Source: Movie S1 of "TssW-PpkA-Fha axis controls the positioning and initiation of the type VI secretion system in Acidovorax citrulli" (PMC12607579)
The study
The authors study the type VI secretion system (T6SS), a contractile spear-like machine that bacteria fire into competitors, in the plant pathogen Acidovorax citrulli AAC00-1. They test what accessory proteins encoded in its T6SS gene cluster do, using deletion mutants and fluorescent tags.

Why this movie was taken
It compares wild type (top row, "WT") with a mutant lacking tssW, a T6SS-cluster gene of previously unknown function (bottom row, "ΔtssW"). Both carry chromosomal sfGFP_TssL (green, T6SS membrane complex) and TssB_mCherry2 (red, T6SS sheath). Columns, as judged from the frames: green and red merged; green over phase contrast; green alone; red alone. Live cells lie on agarose pads. Imaging is probably wide-field, since phase contrast is shown. Printed clock 0 to 300 s, 31 frames, one every 10 s. No scale bar is visible; the paper's quantified fields are 33 × 33 µm, but it is not stated that these panels are that size.

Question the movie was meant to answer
Do the number, position within the cell, or behaviour over time of TssL and TssB foci differ between wild type and ΔtssW, or not?

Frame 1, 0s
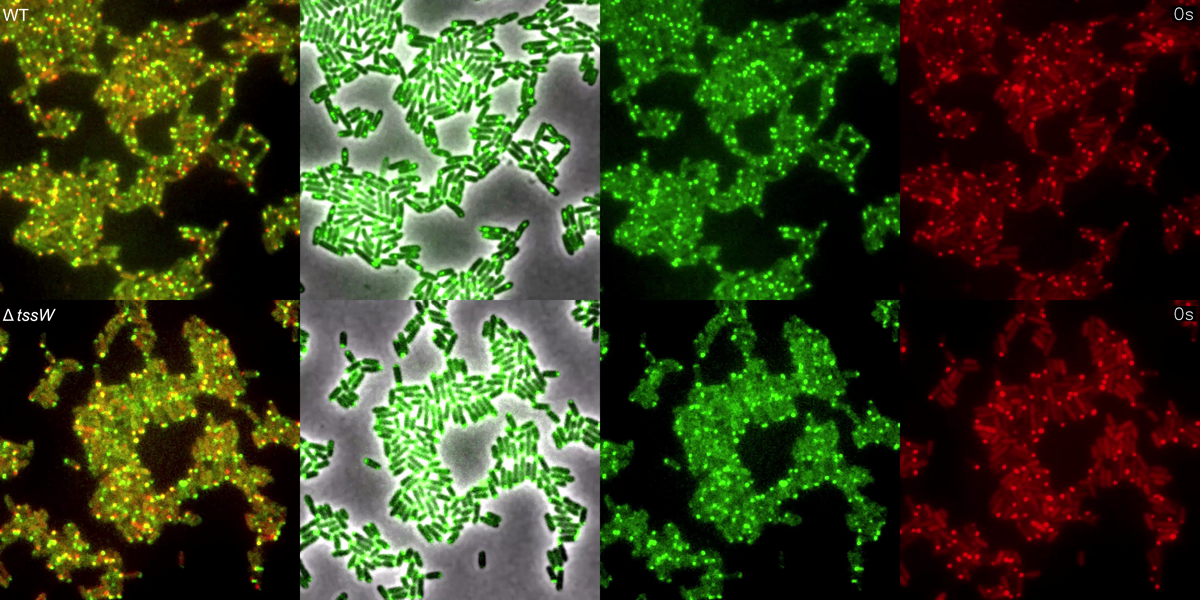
Many rod-shaped Acidovorax citrulli cells are building T6SS machines, nanoscale spear guns that act on neighbours by contact. In well-studied systems, TssL, TssJ and TssM form an envelope-spanning complex that docks a baseplate. From it an inner tube and a TssB/TssC sheath grow into the cytoplasm; the sheath contracts within milliseconds to drive the tube and its effectors outward, and ClpV then recycles the subunits [PMC4632598]. sfGFP_TssL therefore reports where the anchors sit, and TssB_mCherry2 reports sheath, assembled in foci or free as haze. The experiment asks whether losing TssW changes where anchors form, whether sheaths polymerise on them, or how long either lasts.

At time zero both strains already hold discrete TssL and TssB foci above a diffuse cellular pool, so TssW is not strictly required for either protein to cluster. Roughly 40-50% of TssB foci coincide with a TssL focus, as expected for a sheath on its anchor; the rest may be sheath material away from an anchor. Where cells are separate enough to judge, many foci lie at or near the poles in both strains. Per cell area the strains carry similar numbers of TssL foci, but the mutant has about a quarter fewer TssB foci and more cells with only haze. This is one field per strain, displayed at its own brightness, so the deficit is tentative. One frame cannot reveal firing or turnover.

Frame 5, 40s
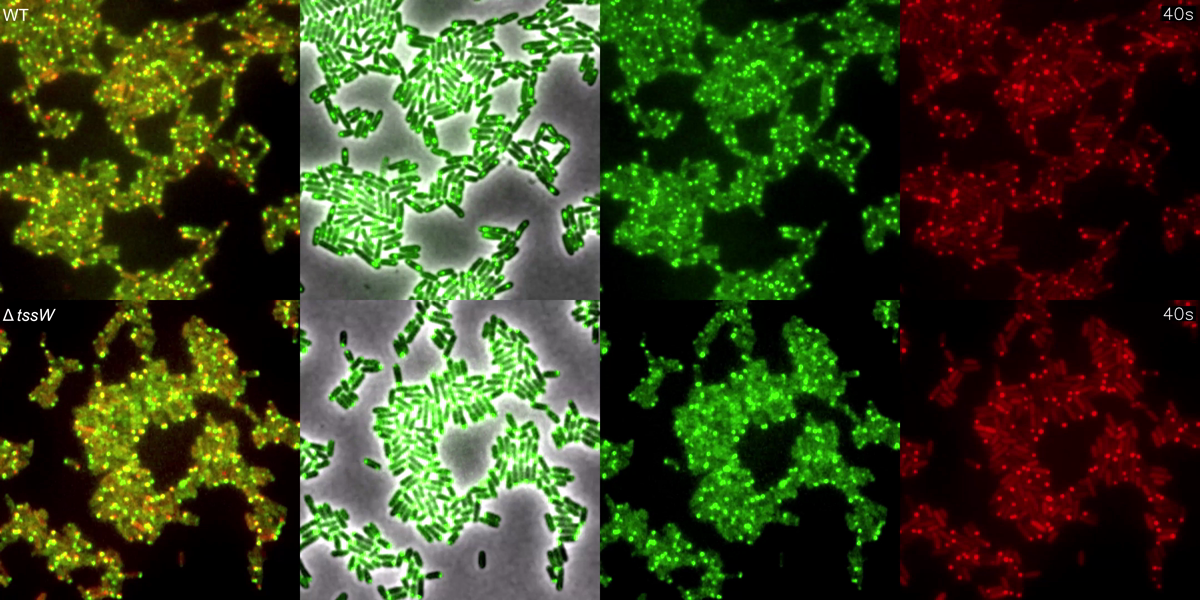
TssL anchors hold their positions over these 40 s while sheaths come and go on and around them, in both strains. Only about 2-3% of TssL foci vanish, whereas about 12% of wild-type and 5% of mutant TssB foci do, and new ones replace them. The same cells keep their TssL foci, so focus drift or bleaching cannot explain the TssB losses. TssW is not needed to hold existing membrane complexes in place. That fits *E. coli*, where sheaths polymerise repeatedly from stable TssL and TssM foci [PMC4632598].

In an outlying wild-type chain, a short TssB streak at 0 s is compact by 10 s and has spread and faded by 40 s, as contraction followed by recycling would look; ten-second sampling cannot show contraction itself. ΔtssW cells both build and dismantle. In the stack of cells at the end of the colony's right arm, new TssB foci appear at 10-20 s as nearby cytoplasmic haze fades, and in the next cluster a bright focus has begun to dissolve by 40 s. Many longer TssB bars, present from the start, match whole cells filled with diffuse pool rather than extended sheaths.

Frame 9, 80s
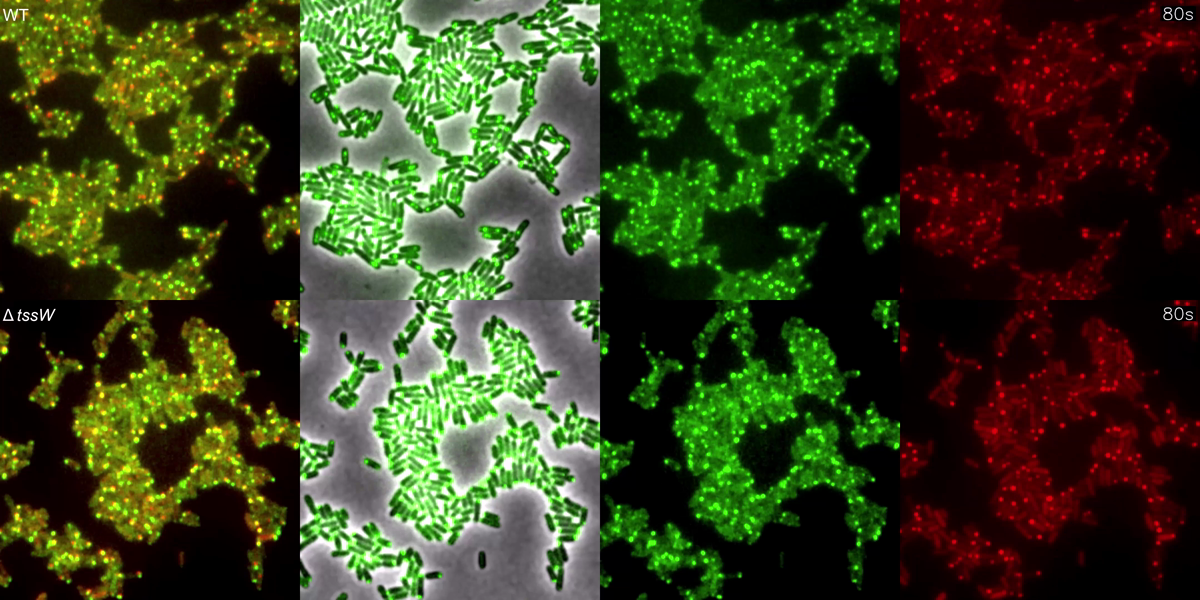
ΔtssW cells assemble new sheaths out of their cytoplasmic TssB, on anchors already in place. In a small mutant cluster whose cells held mostly diffuse TssB at 40 s, one cell gains a bright focus at 50 s and a second cell gains one at its pole by 60 s. As each appears, that cell's haze falls by about half while an adjacent cell's haze hardly changes, and both foci are still there at 80 s. The matching loss of the free pool shows recruitment, not a sheath moving into focus. Each new focus lies on a TssL focus that was already there, so a membrane complex assembled without TssW can still start a sheath. A neighbouring TssB focus also persists, carried along as its own cell pivots between 40 and 60 s and then shifting along that cell.

Turnover is brisker in wild type: about 20% of TssB foci are lost and 16% are new over these 40 s, against about 9% each in the mutant, so TssW may raise the rate without being essential. TssL foci remain put in both strains. The cells stay intact rods despite tight contact, which fits sister cells carrying immunity proteins, though it does not show that any machine fired.

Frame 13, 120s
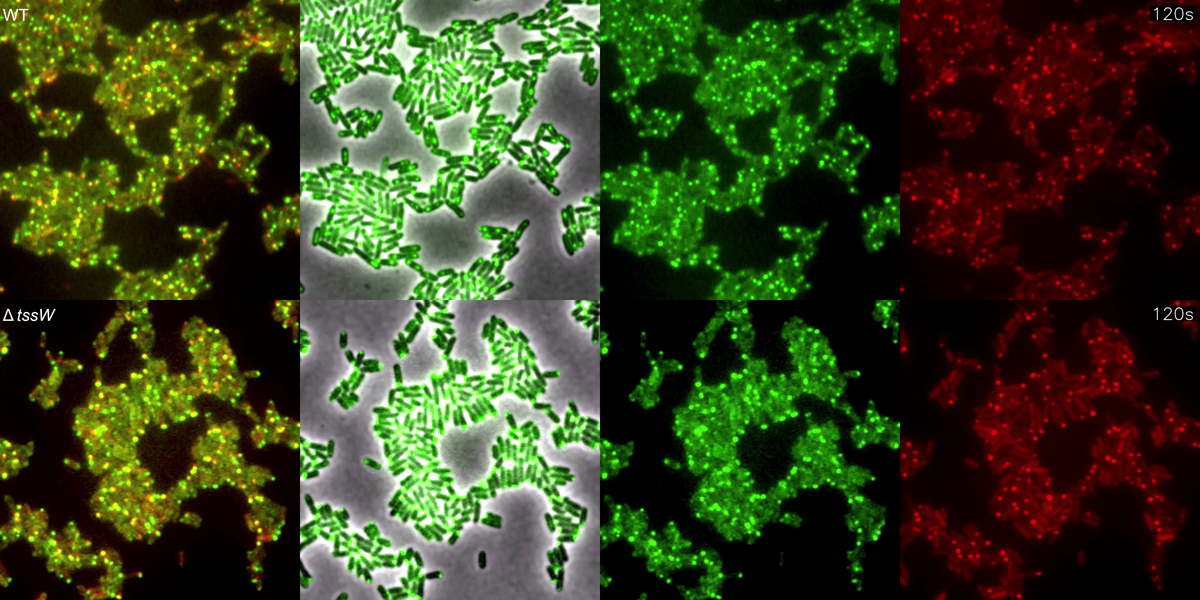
Sheaths keep forming and disappearing over anchors that behave as long-lived fixtures. In ΔtssW, TssL foci at the exposed ends of cells along the colony edge keep their places from 80 to 120 s, and wild-type foci do the same; only about 2-3% vanish in either strain. TssL foci also stand out from the diffuse pool as clearly at 120 s as at the start, so there is no sign of anchor disassembly.

TssB is less fixed. In a row of three mutant cells at the colony's right edge, one cell filled with haze condenses a TssB focus at 90 s, and its remaining pool falls by about half by 110 s while its two neighbours stay diffuse. Neighbouring cells therefore start sheaths independently rather than in a wave. About 14% of wild-type TssB foci are lost and 16% are new over the interval, against about 9% and 10% in the mutant. Compact foci in the mutant's small cluster persist throughout, so a sheath or its contracted remnant can last tens of seconds without TssW. The steady TssB bars in one wild-type group have the width and length of whole cells and are probably undepleted cytoplasm. None of this shows firing.

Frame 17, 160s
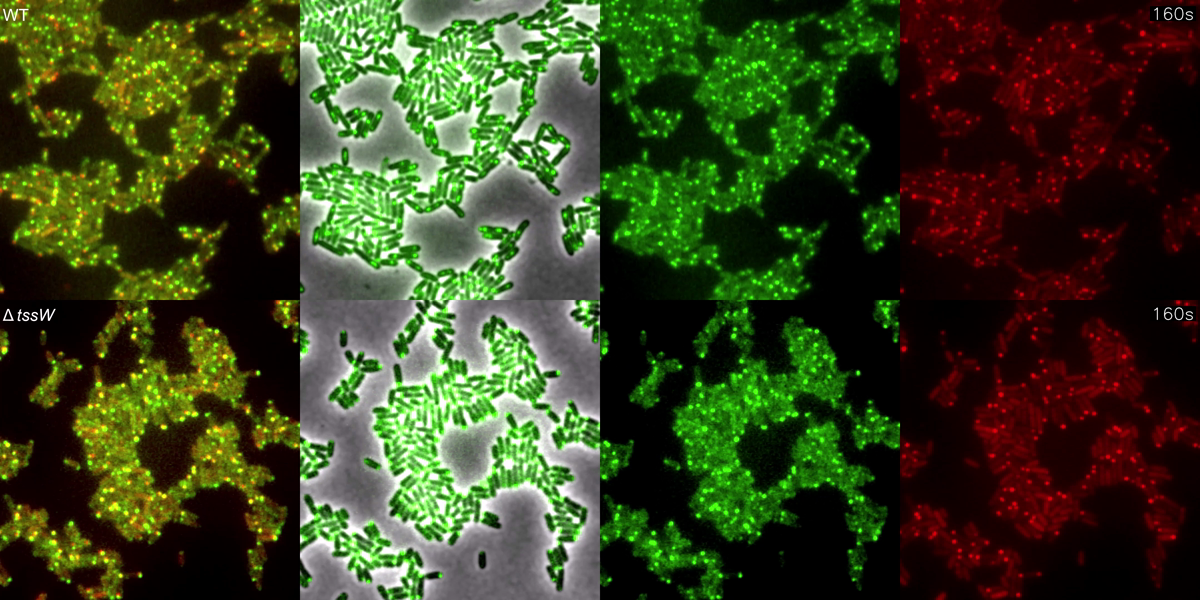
Membrane anchors stay docked while individual cells switch between holding a TssB focus and holding diffuse TssB. In ΔtssW, TssL foci on poles facing the central gap and on the colony's outer edge remain at the same sites, as do bright foci in the wild-type chains. A TssL complex can thus hold its place without TssW, consistent with anchorage in the envelope.

In a wild-type cell beside the open ring of cells, compact TssB foci at 120-140 s give way by 150-160 s to an even band along the cell while TssL remains at the site. Return of subunits to the cytoplasm would produce this, though a new extended sheath cannot be excluded. In the mutant cluster beside the colony's right arm, a group of diffuse cells gains a polar TssB focus at 160 s as its haze begins to fall. In *Vibrio cholerae*, a sheath takes 20-30 s to build and, once contracted, tens of seconds to dismantle [PMC4632598], so these changes are on a plausible timescale. The wild type again turns over more, losing about 16% of its TssB foci against 8% in the mutant. General dimming of TssB foci and haze together is probably bleaching.

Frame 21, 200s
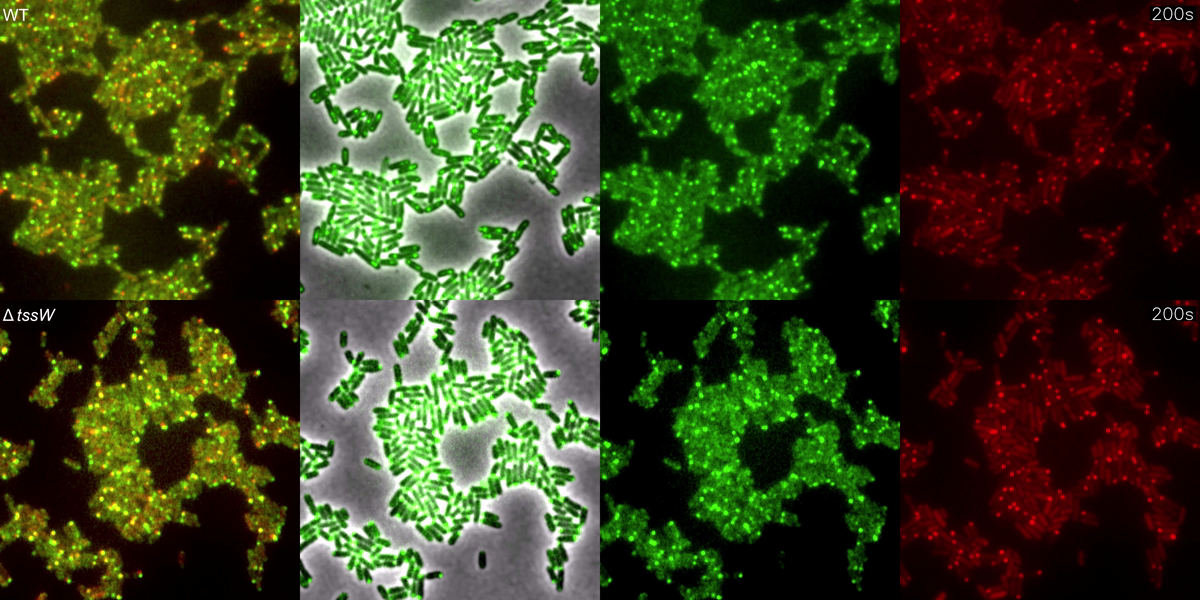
Sheath turnover continues in both strains over anchors that do not move. In ΔtssW, the TssL focus at the free pole of a cell jutting from the colony edge holds its place throughout, as do foci along the rim of the central gap; wild-type TssL foci at the ends of outlying cells do the same.

In the mutant's small cluster, a polar TssB focus fades gradually from 160 to 200 s while that cell's cytoplasmic TssB partly recovers and its TssL anchor stays bright. Opposite changes in focus and haze mean slow disassembly and recycling rather than bleaching, which would dim both. In the cluster beside the right arm, another TssB focus builds at 190 s as haze falls. The mutant thus both dismantles and builds sheaths, but over these 40 s it loses about 6% of its TssB foci against 12% in wild type.

Disassembly does not prove that a sheath fired, and the reporters do not show secretion, so any role for TssW in loading, triggering or effector delivery could be missed. Wild-type TssL foci soften slightly without their sites emptying, so focus or bleaching is likelier than anchor loss.

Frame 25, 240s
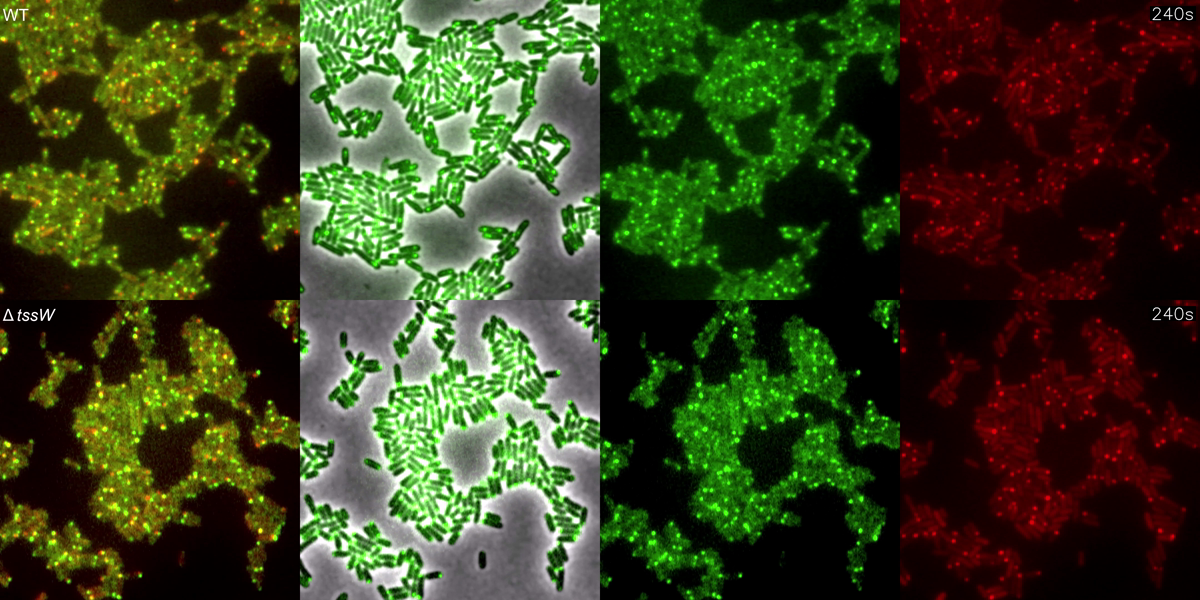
A wild-type cell and a mutant cell each gather diffuse TssB into a focus during these 40 s. In wild type, the cell beside the open ring of cells shows an even TssB band along its length until 220 s; at 230 s a bright compact spot appears at one site on it, next to a bright TssL focus, and the band fades by 240 s. This could be an extended sheath contracting or a pool condensing into a new sheath. In ΔtssW, an edge cell of the stack ending the right arm gains a polar focus at 210-220 s as its haze falls. TssL foci around the central gap and on the jutting cell stay in place, as they do in outlying wild-type cells. TssB sites still turn over faster in wild type, about 10% lost and 16% new against 6% and 7%.

Cells also differ within a strain. An isolated ΔtssW cell below the colony has a diffuse TssB pool comparable to another solitary mutant cell's, but a quarter or less of the TssL signal of its solitary siblings, and no clear focus of either protein. A sheath pool without anchors fits the idea that anchors come first, and argues against the whole system being silent; one cell cannot tie this to TssW.

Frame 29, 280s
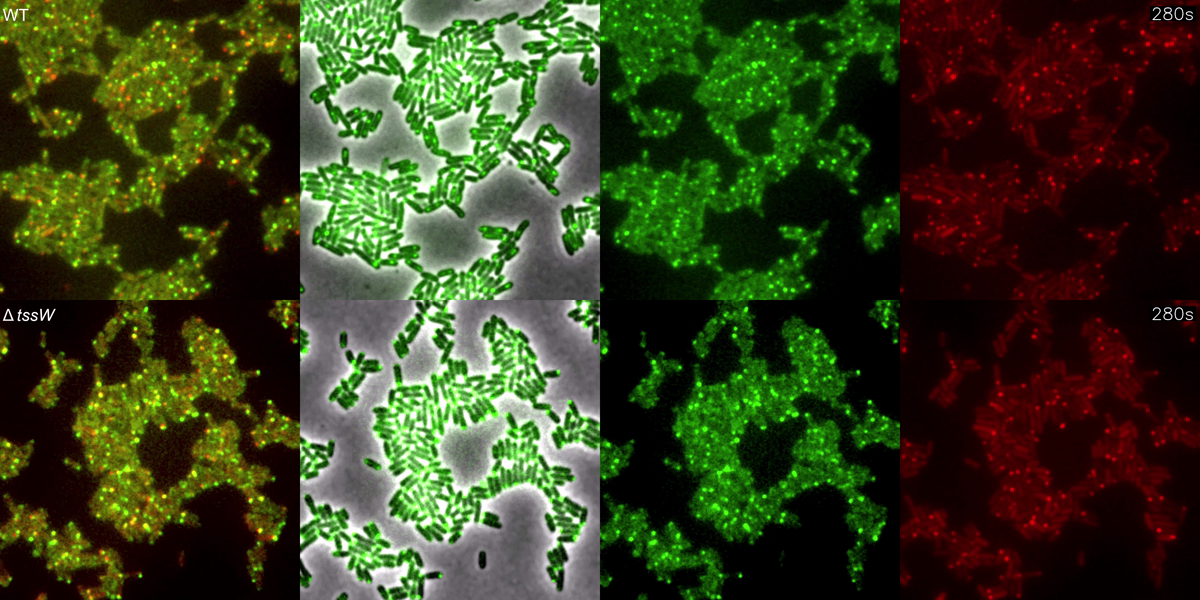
Mutant cells finish dismantling sheaths and refill their cytoplasmic pools. In the small ΔtssW cluster, a TssB focus that had been fading merges into the haze by about 270-280 s while that cell's diffuse TssB rises. A neighbouring cell, whose pool was already full, shows a faint new spot at 280 s on its persistent polar TssL focus. Both the free subunits and the anchor therefore remain available for another sheath without TssW.

Wild-type sheaths can be shorter lived. In an outlying cell, TssB gathers by 240-250 s at a pole that already holds a TssL focus, and has dropped back by 280 s while the TssL focus stays. Over the interval about 13% of wild-type and 9% of mutant TssB foci are lost, and about 12% are new in each, so the strains differ less here than before. Only about 2% of TssL foci vanish in either strain, including those around the central gap and at the jutting cell's free pole, so the TssB changes are not a focus shift. The tags do not report effector loading or delivery.

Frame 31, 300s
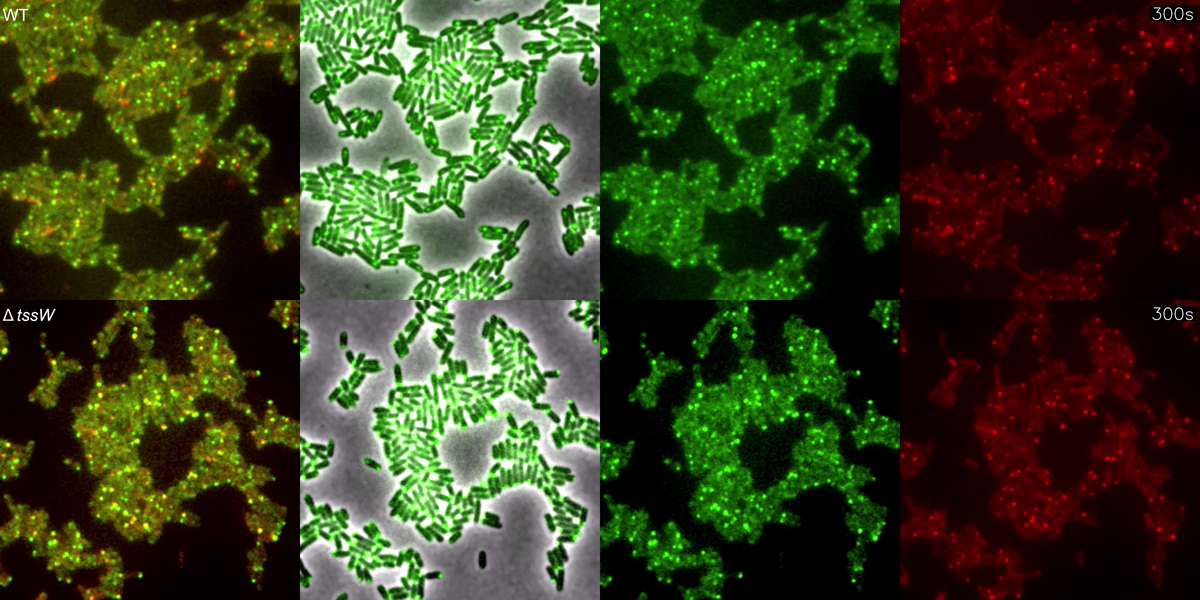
One mutant cell now rebuilds a sheath on an anchor it used before. In the small ΔtssW cluster, the polar TssB focus that formed at 60 s and had dissolved by 210 s is replaced by a new focus at 290-300 s, with haze falling again and TssL still at that pole. Elsewhere little changes in 20 s: anchors and compact TssB foci remain in both strains, about 5% of wild-type and 1% of mutant TssB foci disappear, and the rods show no rounding or lysis.

Over five minutes, then, cells without TssW position TssL complexes, keep them, and build, dismantle and rebuild TssB assemblies on them. TssW is therefore not essential for building or holding either structure. The strains are not the same, however: the mutant has fewer TssB foci per cell area at similar TssL density, and its TssB sites last longer, with a median of about 230 s against 150 s. TssW thus probably helps sheaths start or turn over, directly or through the system's regulation, although one field per strain cannot prove it. Whether this alters killing would need secretion or competition assays.

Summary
Acidovorax citrulli* builds T6SS machines from an envelope anchor containing TssL and a contractile sheath containing TssB. In other bacteria the sheath grows on an anchored baseplate, fires within milliseconds and is recycled over tens of seconds [PMC4632598]. At 0 s both strains already held TssL and TssB foci, some coinciding and many at cell ends where cells were separable. TssL foci stayed put: only about 1-5% of sites emptied in any 40 s. TssB turned over on and around them to the end. In a small ΔtssW cluster, two cells gained foci at 50 and 60 s while their cytoplasmic TssB fell by about half; one focus faded by 210 s as the pool refilled, and a new one formed at the same pole at 290 s. A wild-type cell gathered a TssB band into a spot at 230 s, and another wild-type focus lasted only from about 240 to 270 s. Gradual dimming of TssB foci and haze together is probably bleaching. Cells remained intact rods. Firing was never resolved at 10 s sampling.

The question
The movie answers partly. TssL foci are similar in number per cell area in the two strains, and position looks broadly similar, with many foci near poles, though crowding prevents a firm comparison. TssB differs: at 0 s ΔtssW has about a quarter fewer foci per cell area (roughly 13-30% fewer depending on the threshold) and more cells with only haze. Its TssB sites also turn over more slowly: about 7-8% are lost per 40 s against about 14% in wild type, and sites present at 0 s last a median of about 230 s against 150 s. Some wild-type losses may be short shifts rather than disassembly. Vector-carrying strains in the paper's companion movies differ in the same direction. TssW is therefore not essential for anchors or sheaths, but probably promotes sheath assembly and turnover. With one field per strain, displayed at its own brightness, the size of the effect needs counts per cell from replicate fields.

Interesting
First, one ΔtssW cell runs a whole cycle: TssB condenses on a polar TssL focus, dissolves over about 150 s as the cytoplasm refills, then condenses there again. I am confident of the exchange between pool and focus and of the reuse of the site, but not that the sheath contracted. Subsecond imaging with a ClpV reporter would tell.

Second, fewer and longer-lasting TssB foci on a similar number of anchors suggest that TssW acts after anchors form, perhaps on regulation. In *Serratia*, losing the kinase PpkA abolishes TssB foci and losing the phosphatase PppA makes them more static [PMC6082577]; a link between TssW and this pathway is a guess. Confidence is moderate for the difference and low for the cause. Replicate fields, complementation and PpkA or PppA mutants would test it.

Third, an isolated ΔtssW cell keeps a diffuse TssB pool but has little TssL and no clear focus of either. It fits a cell without anchors and argues against shutdown of the whole cluster, but the cell could also be dead. A viability dye with single-cell TssL and TssB levels, scored in both strains, would distinguish these.

